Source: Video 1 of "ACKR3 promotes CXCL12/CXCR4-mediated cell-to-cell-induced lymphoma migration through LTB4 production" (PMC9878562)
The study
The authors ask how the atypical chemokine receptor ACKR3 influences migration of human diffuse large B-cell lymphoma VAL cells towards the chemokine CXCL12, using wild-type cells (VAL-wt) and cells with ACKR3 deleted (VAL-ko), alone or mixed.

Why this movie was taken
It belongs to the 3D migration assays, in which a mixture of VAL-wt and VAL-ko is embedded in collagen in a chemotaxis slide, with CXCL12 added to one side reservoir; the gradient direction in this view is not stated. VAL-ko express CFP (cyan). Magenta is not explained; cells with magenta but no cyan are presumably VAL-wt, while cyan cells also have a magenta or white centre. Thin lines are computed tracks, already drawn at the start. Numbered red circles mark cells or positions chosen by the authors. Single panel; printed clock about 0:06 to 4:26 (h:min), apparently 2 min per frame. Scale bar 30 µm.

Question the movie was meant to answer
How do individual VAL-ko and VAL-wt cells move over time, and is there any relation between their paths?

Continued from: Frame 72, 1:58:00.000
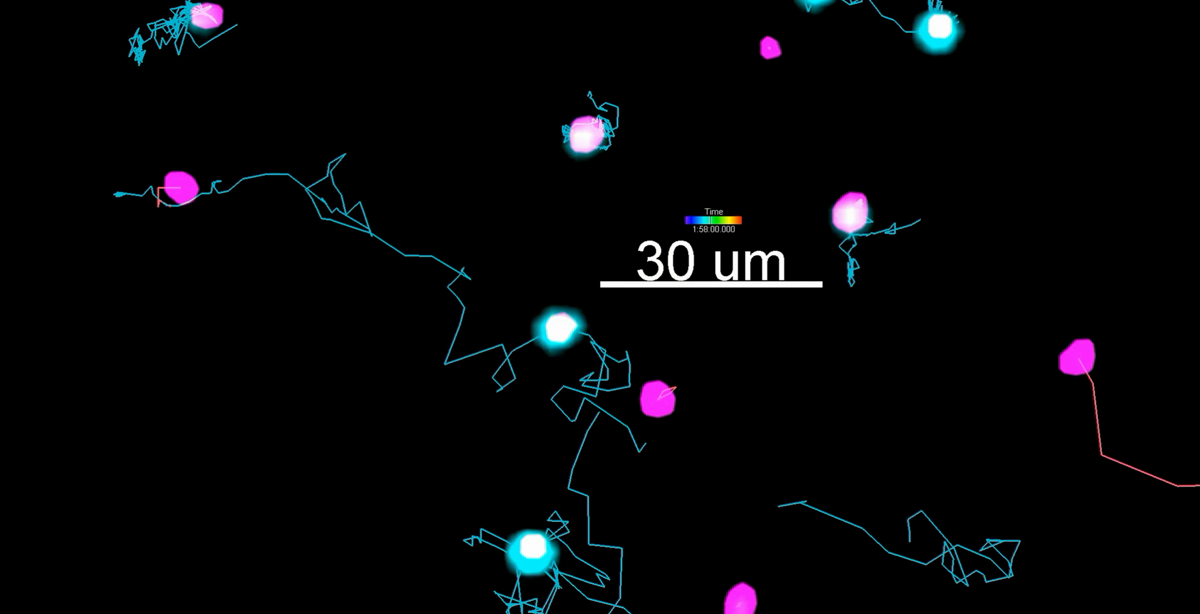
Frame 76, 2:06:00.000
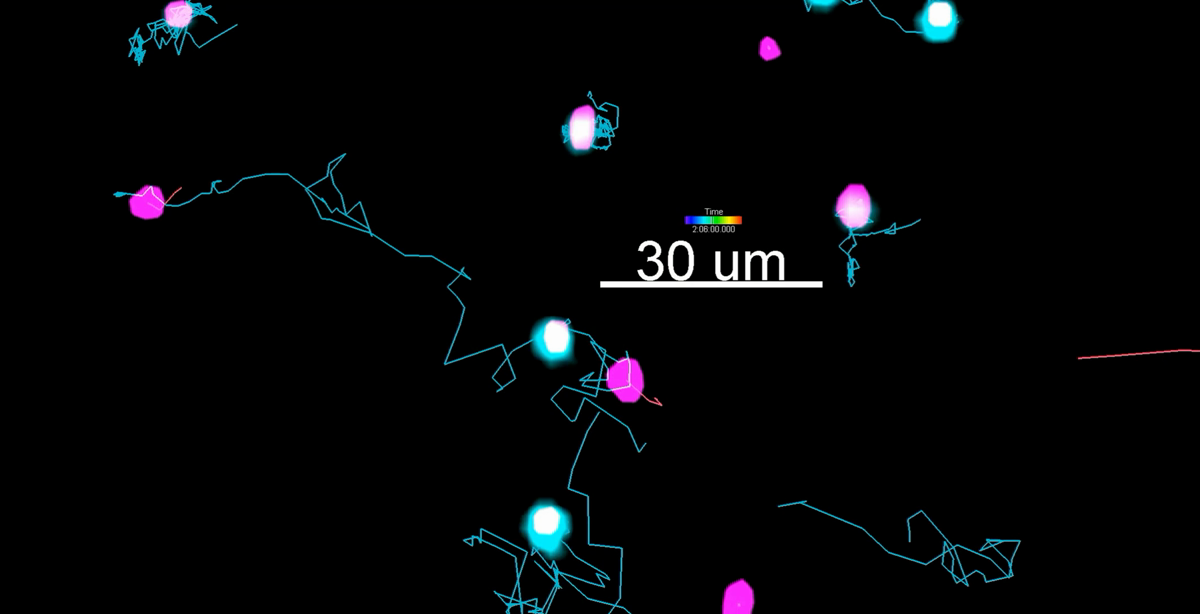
The presumed VAL-wt neighbour now steps onto ground that VAL-ko cell 3 crossed earlier, an event compatible with a VAL-wt cell following a VAL-ko cell. It only jitters until 2:02, elongates toward cell 3 by 2:04, then moves about 5 µm along that axis. Its front has probably polarised before its body advanced. Cell 3 dithers, with little net movement, so the gap closes from about 16 to 11 µm mainly through the VAL-wt cell. A residual cue or opened collagen gap could guide it, but one step cannot exclude chance.

The lower VAL-ko cell shows a small CFP-filled protrusion at 2:02, pointing the way its body moves about 3 µm by 2:04; it then drifts partly back. Protrusion-led crawling therefore survives ACKR3 loss, though without persistence.

The cell that had rounded at 1:58 elongates again, turns back toward its entry side and leaves by 2:04, so its loss of polarity was brief. Cell 2 moves about 5 µm along the far stretch, away from cell 3, and still has not left the place where cell 1 began.

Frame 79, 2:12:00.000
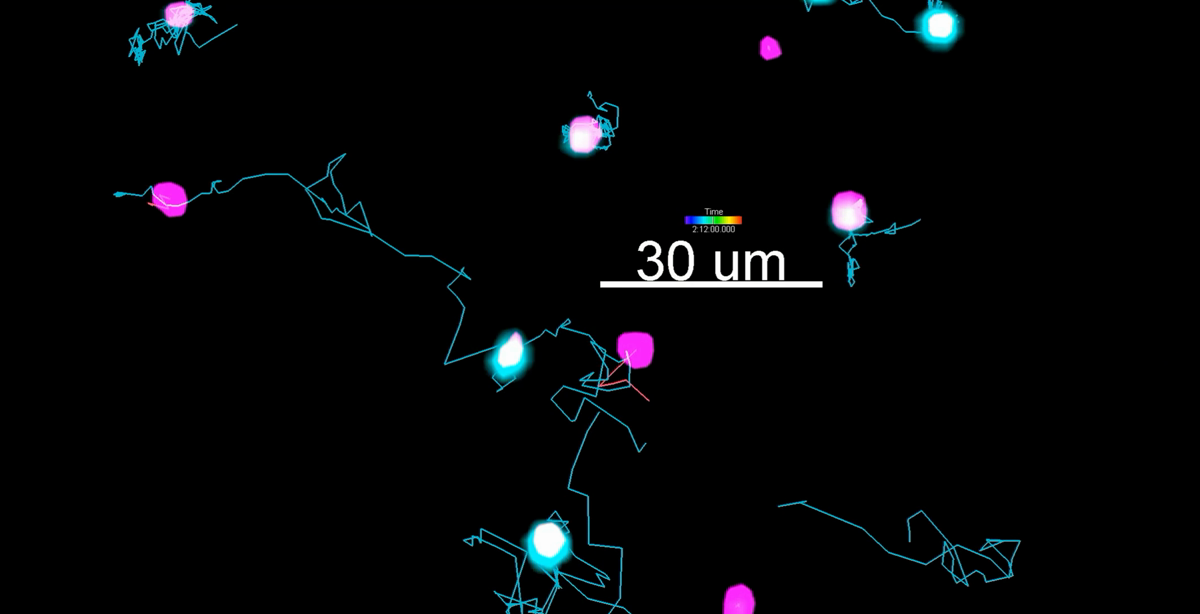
The presumed VAL-wt neighbour abandons the course that looked compatible with following. It takes two short steps of just under 2 µm each over ground VAL-ko cell 3 had crossed, then at 2:10–2:12 turns sharply and runs about 7 µm away from that cell. It ends on another part of cell 3's old path, reached by cutting across rather than retracing it. Its actin front has probably collapsed and re-formed on another side. Cell 3 meanwhile advances about 1–2 µm per step, then about 4.5 µm along its path, narrowing as it speeds up, perhaps squeezing through a collagen pore. The gap between centres therefore holds at 10–12 µm, then jumps to about 17 µm as both cells move apart, weakening the case for a trail cue, though not excluding intermittent guidance.

Cell 2 steps back and forth on the far stretch, net about 3 µm toward cell 3, still about 50 µm away. The lower VAL-ko cell wanders 1–4 µm per step with little net gain.

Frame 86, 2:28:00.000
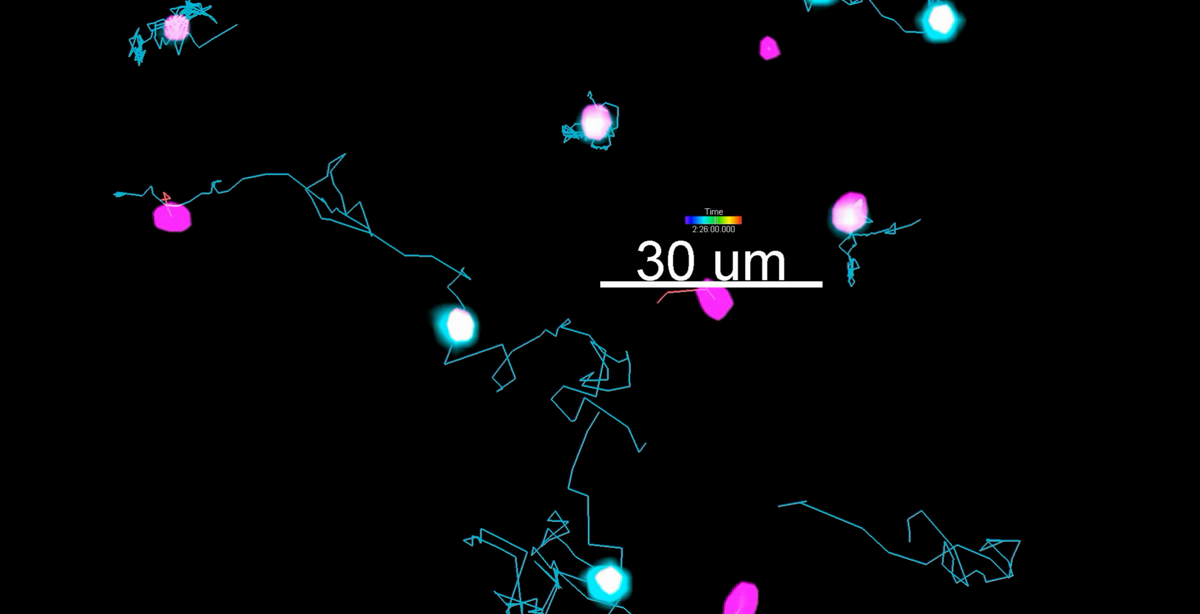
The two cells that met earlier now separate decisively, each polarising on its own axis. The presumed VAL-wt neighbour elongates along its heading at 2:14–2:16, probably with actin pushing the front and myosin squeezing the rear. It ends about 13 µm from its start, fastest at 2:20–2:22, then nearly stops. VAL-ko cell 3 first makes a small detour, backing off about 5 µm by 2:14 and lingering. From 2:20 it rejoins its course and covers roughly 5–8 µm per two minutes with sharp turns, elongating at 2:22 along the axis of its next step. The gap doubles from about 17 to 35 µm by 2:26 on the printed clock, so any cue linking them was at most transient.

The lower VAL-ko cell switches from wandering to directed movement, covering about 11 µm on one general heading after 2:16. ACKR3 loss therefore leaves intermittent persistence possible in a second cell.

Cell 2 still jitters within about 2–6 µm of cell 1's starting place, as it has for an hour; cell 3's advance along its track brings them to about 41 µm apart.

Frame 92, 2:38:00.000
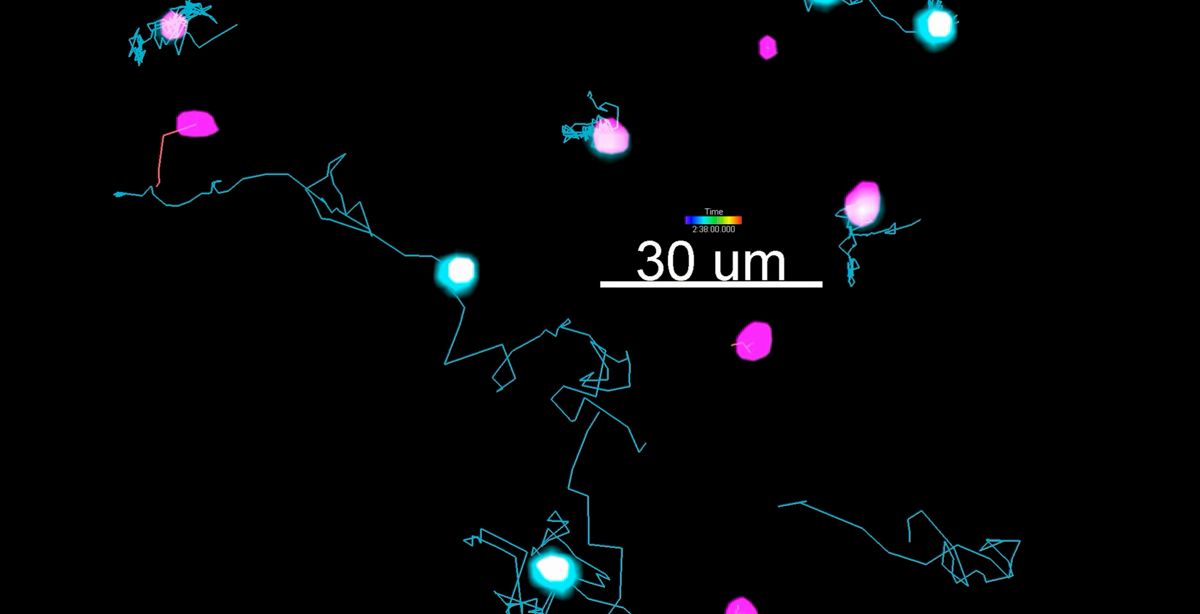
Presumed VAL-wt cell 2 gives up cell 1's former place after staying within about 6 µm of it since 1:20, while VAL-ko cell 3 keeps crawling along the track that leads there. Cell 3 gains about 8 µm on its zigzagging track, in 2 µm steps that fall below 1 µm by 2:38; its front is probably weakening or meeting denser collagen. Cell 2 first shifts across the far stretch and pauses at 2:32 less than 1 µm from cell 1's starting point, then runs about 9 µm in four minutes with a sharp turn. It lies elongated along the new heading, probably with a freshly formed actin front and contracting rear. It ends about 9 µm off the path, still some 40 µm from cell 3, so the place is empty again before the VAL-ko cell is near. Its long stay was therefore not permanent arrest.

The former VAL-wt neighbour makes two steps of about 4 µm, then rounds up and slows, widening its gap from cell 3 to about 41 µm. Any link between them has not persisted.

The lower VAL-ko cell turns back, zigzagging about 7–8 µm net with its largest step by 2:34, so its directed phase was brief. The other VAL-ko cells shift only a few micrometres.

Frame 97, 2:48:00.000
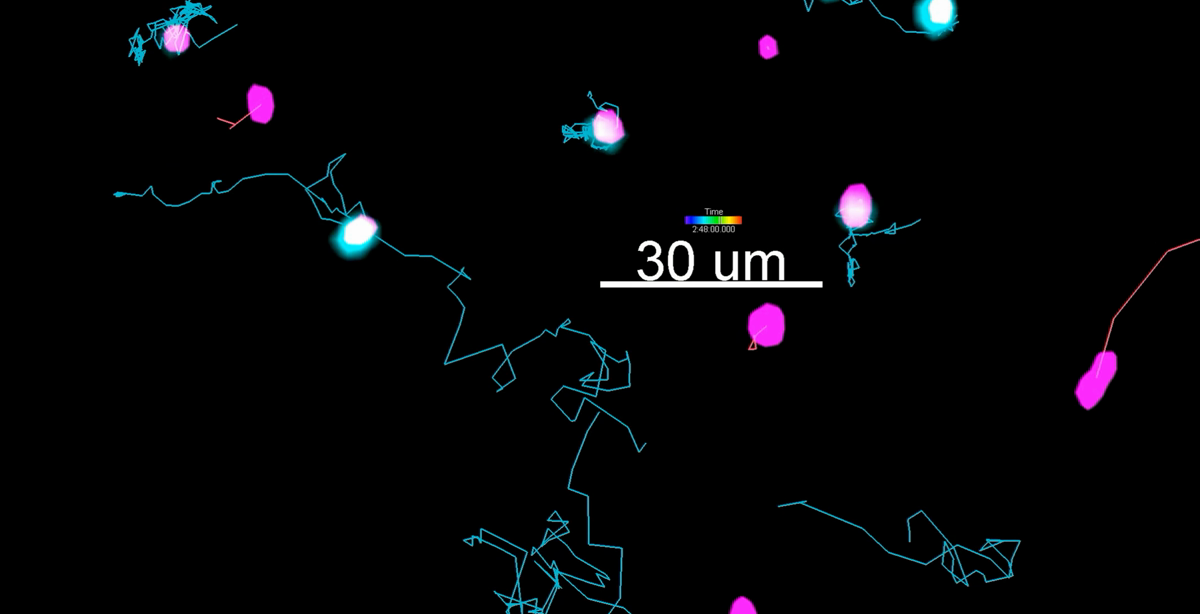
VAL-ko cell 3 recovers its persistence. It first backs up about 2 µm, as its path does, then crawls roughly 15 µm in six minutes before slowing to under 2 µm by 2:48. Its front has probably re-formed on the forward side after the slowdown at 2:38, so that pause was temporary.

Presumed VAL-wt cell 2 rounds up and nearly stops by 2:42, then drifts. It elongates as it moves about 5 µm in the final step, probably with renewed polarity. Its gap from cell 3 falls from about 40 to 22 µm, mostly through cell 3's advance. Cell 2 travels well off the path, however, so this is convergence by separate routes, not following.

Another presumed VAL-wt cell enters by 2:42 and covers about 20 µm between 2:44 and 2:48, elongated roughly along its heading. The lower VAL-ko cell moves about 11 µm in two steps and leaves by 2:44. Fast phases therefore occur in both genotypes, while cell 3's former neighbour only jitters.

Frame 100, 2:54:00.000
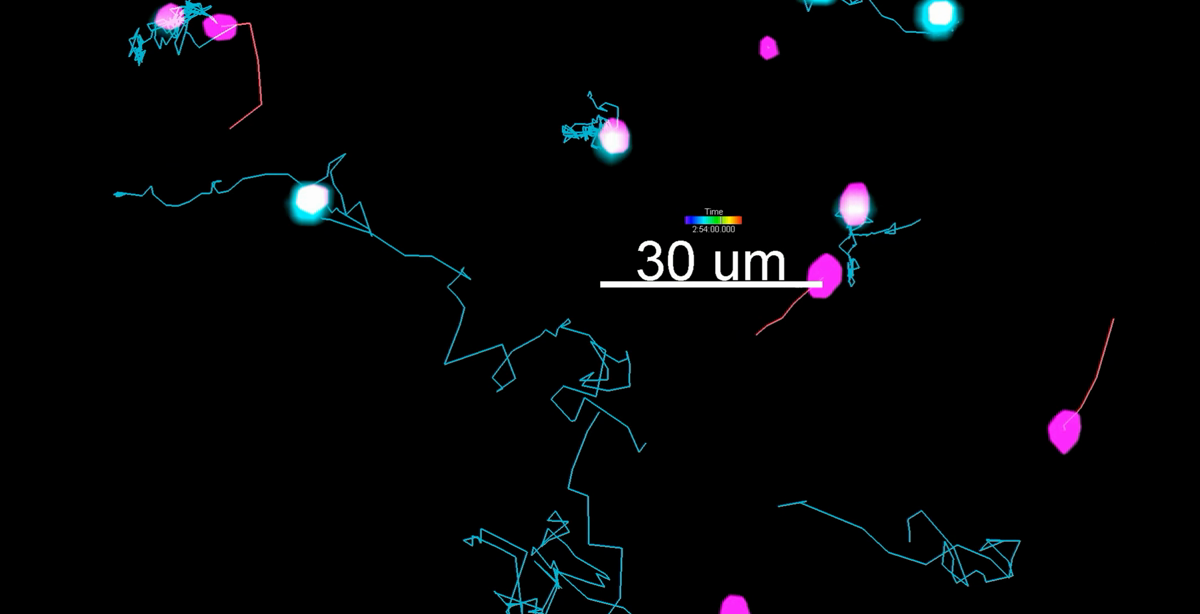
Two presumed VAL-wt cells polarise and approach different, slower VAL-ko cells, but neither follows a moving one. The former neighbour of cell 3 ends its jittering and speeds up from about 2–3 to 5 µm per two minutes. At 2:52 it extends a narrow protrusion several micrometres ahead, and its body moves that way and becomes compact by 2:54. An actin-driven front has probably found a collagen gap, with rear contraction bringing up the cell body. Its gap to the nearby VAL-ko cell halves from about 20 to 10 µm, while that cell barely moves.

Cell 2 crawls about 11 µm, then turns sharply toward the VAL-ko cell wandering near the edge and elongates that way; their gap falls from about 14 to 7 µm. A local cue, shared matrix passages or chance could explain both approaches.

VAL-ko cell 3 gains about 8 µm unevenly, and its gap from cell 2 widens to roughly 27 µm, so their convergence has ended. The recently entered VAL-wt cell slows almost to rest and becomes compact, probably losing polarity.

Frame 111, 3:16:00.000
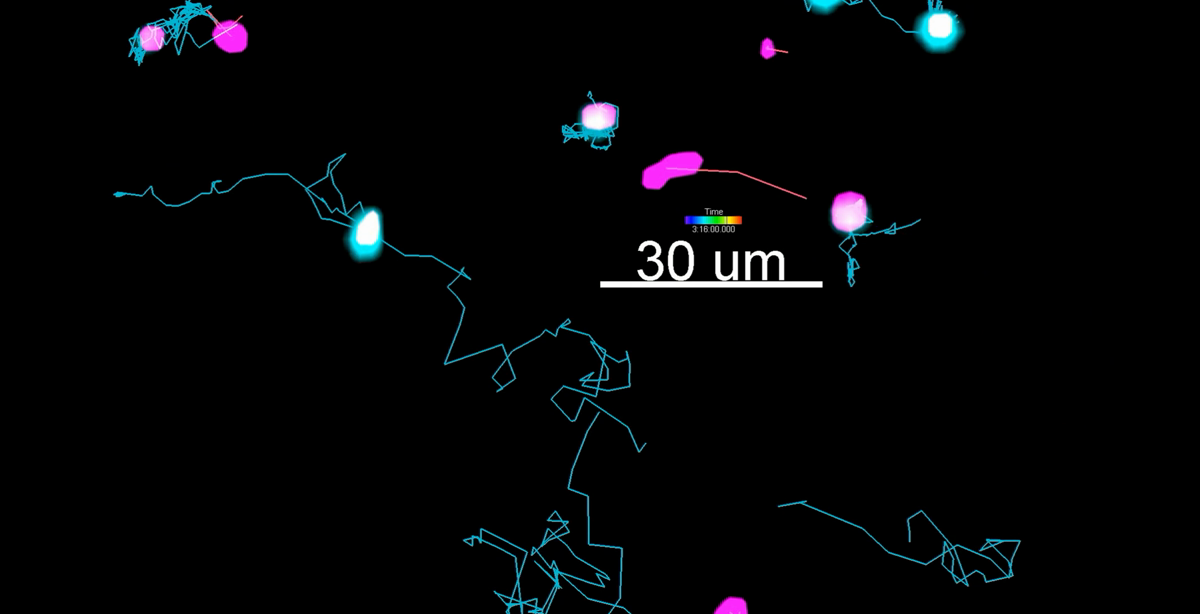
Two presumed VAL-wt cells now pass the same slow VAL-ko cell without stopping, so closeness does not hold them. The former neighbour of cell 3 comes within about 6 µm of it by 3:00, then crawls on more than 20 µm to the edge, fastest before 3:04. This weakens the attraction I considered at 2:54.

The VAL-wt cell that had been resting elongates and runs about 18 µm between 2:58 and 3:02. It touches the VAL-ko cell as a stretched body at 3:06, overlaps it completely at 3:08, emerges on the opposite side at 3:10 and is clear by 3:12; it then runs another 19 µm, stretched along its course. The unbroken sequence makes it almost certainly one cell, squeezing past or travelling at another depth. The VAL-ko cell barely shifts, and the two VAL-wt cells leave in different directions.

VAL-ko cell 3 detours about 7 µm by 3:02, then turns back, ending about 9 µm behind its start on ground it crossed earlier. Cell 2 hovers 6–11 µm from its wandering VAL-ko neighbour, with no following.

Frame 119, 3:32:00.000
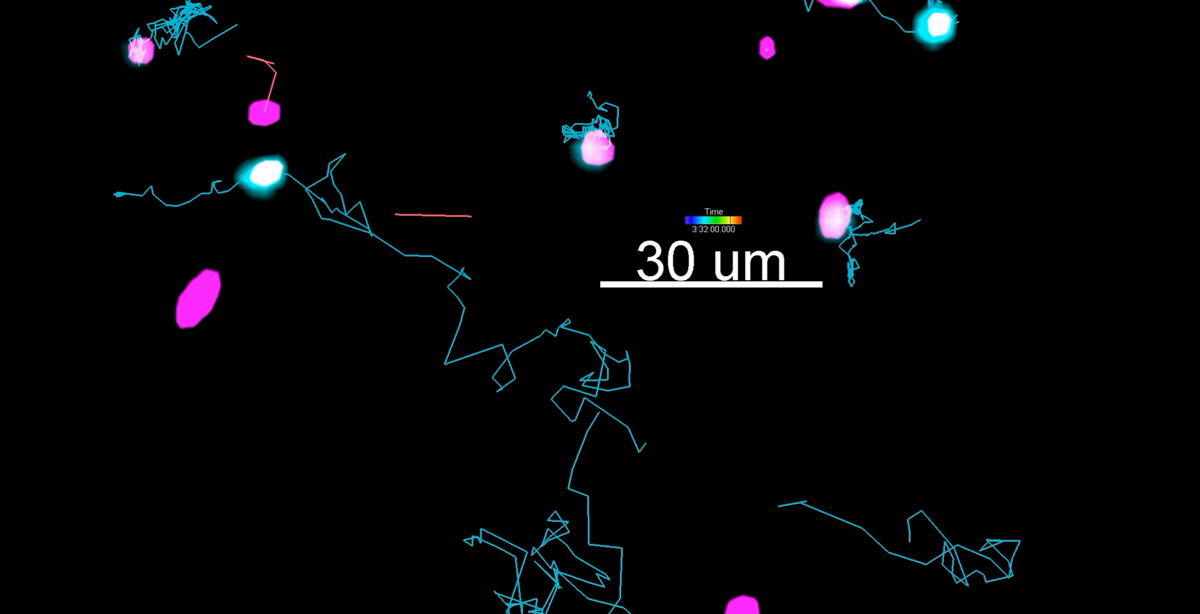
A fast presumed VAL-wt cell, the one that squeezed past the slow VAL-ko cell earlier, now runs into VAL-ko cell 3 and passes it too. It keeps a general heading and closes the gap from about 42 to 10 µm by 3:26; at 3:28 its body abuts and partly overlaps cell 3, and by 3:30 a matching cell is beyond it, having run about 20 µm in four minutes. It then moves off, elongated, to about 19 µm away. This is a brief encounter and crossing rather than following.

Cell 3 lingers from 3:18 to 3:24, elongates more than twofold at 3:26, stays stretched alongside the VAL-wt cell at 3:28 and moves about 8 µm along its path by 3:32. Its front has probably re-formed. The stretching begins while the other body is still several micrometres away, so body contact did not start it, though fine protrusions, a local cue or the push of the passing cell could have helped; cell 3 has also restarted alone before.

Cell 2 zigzags, leaves the VAL-ko cell it hovered beside, then takes a 6 µm step towards cell 3. Their gap falls from 32 to 8 µm overall, with both cells contributing, so this is again convergence by separate routes.

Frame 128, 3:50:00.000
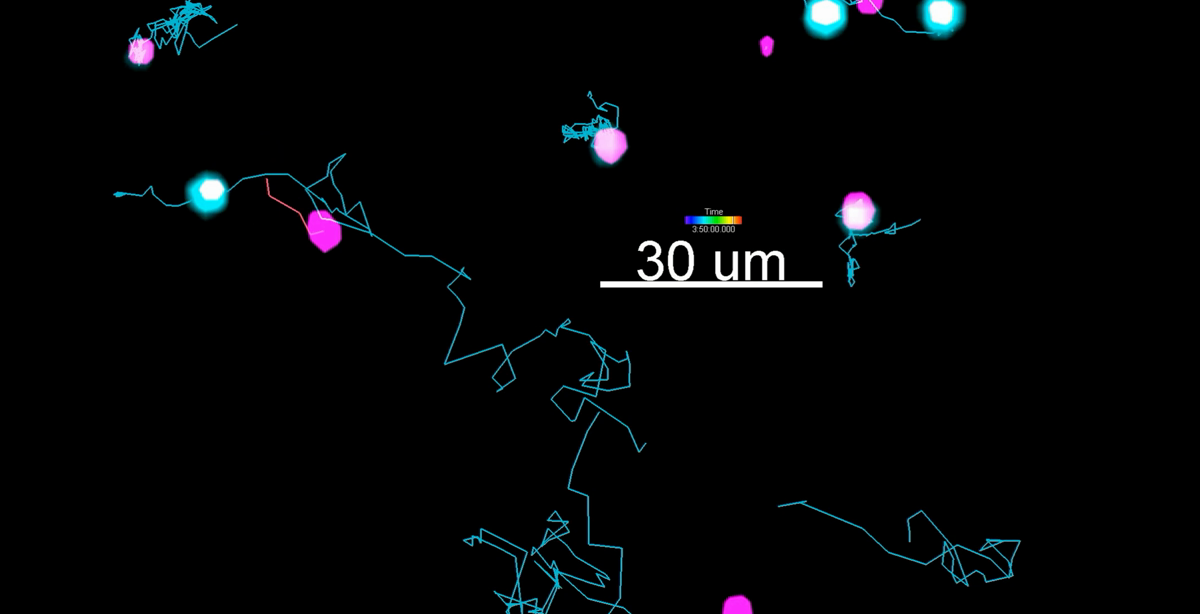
Presumed VAL-wt cell 2 crosses VAL-ko cell 3's recent path, then turns away rather than following. Cell 3 crawls about 5 µm by 3:36 and then almost stops, rounded, probably with no stable actin front. Cell 2 covers a similar distance toward the spot cell 3 has just left, hesitates until 3:40 and crosses there by 3:44. It then runs about 8 µm in four minutes, roughly alongside cell 3's older track but in the opposite direction, ending on it. Their gap stays near 7–9 µm until 3:44, then widens to about 16 µm. A collagen passage opened by cell 3 could ease this reversed route, but chance crossing is equally possible, and a cue holding the pair together is unlikely.

The fast VAL-wt cell crawls about 19 µm in four minutes, turns back, then runs to the edge and leaves by 3:48, again repolarising quickly. At another edge a VAL-ko cell that was already partly in view moves farther in and shifts about 5 µm, parting from a CFP-negative cell beside it; the remaining VAL-ko cells only jitter.

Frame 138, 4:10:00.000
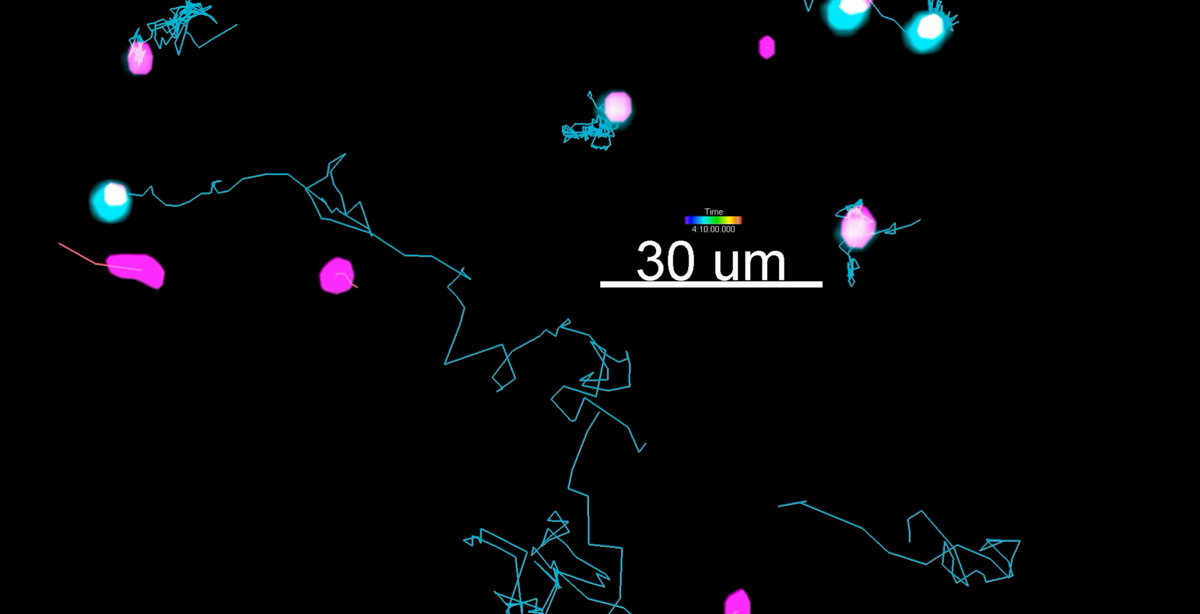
VAL-ko cell 3 resumes slow, persistent crawling and reaches the place where presumed VAL-wt cell 1 began and cell 2 later stayed for over an hour. It gains about 13 µm, mostly in steps of 1–2 µm per two minutes and slowest at first, passing within about 1 µm of cell 1's starting point at 4:04 and stopping about 6 µm beyond it by 4:10. It stays rounded, so its front is probably weak but stable in direction, showing that persistence does not need speed or a stretched body. Both VAL-wt cells are long gone, cell 1 for nearly four hours and cell 2 for about an hour and a half. This is arrival at a vacated place, not pursuit: a residual cue, an open collagen passage or chance could bring it here.

Cell 2 moves about 6 µm by 3:54, then turns off cell 3's old track and ends in short reversals some 6–8 µm from it. The gap doubles to about 32 µm, arguing against sustained guidance between these two.

Another presumed VAL-wt cell, possibly the fast one returning, enters near cell 3 by about 4:06. It stretches along its heading and crawls about 11 µm past cell 3, roughly 10 µm away and in the opposite direction. Opposed headings so close together are hard to explain by one shared CXCL12 response. The other VAL-ko cells mostly wander locally, shifting a few micrometres.

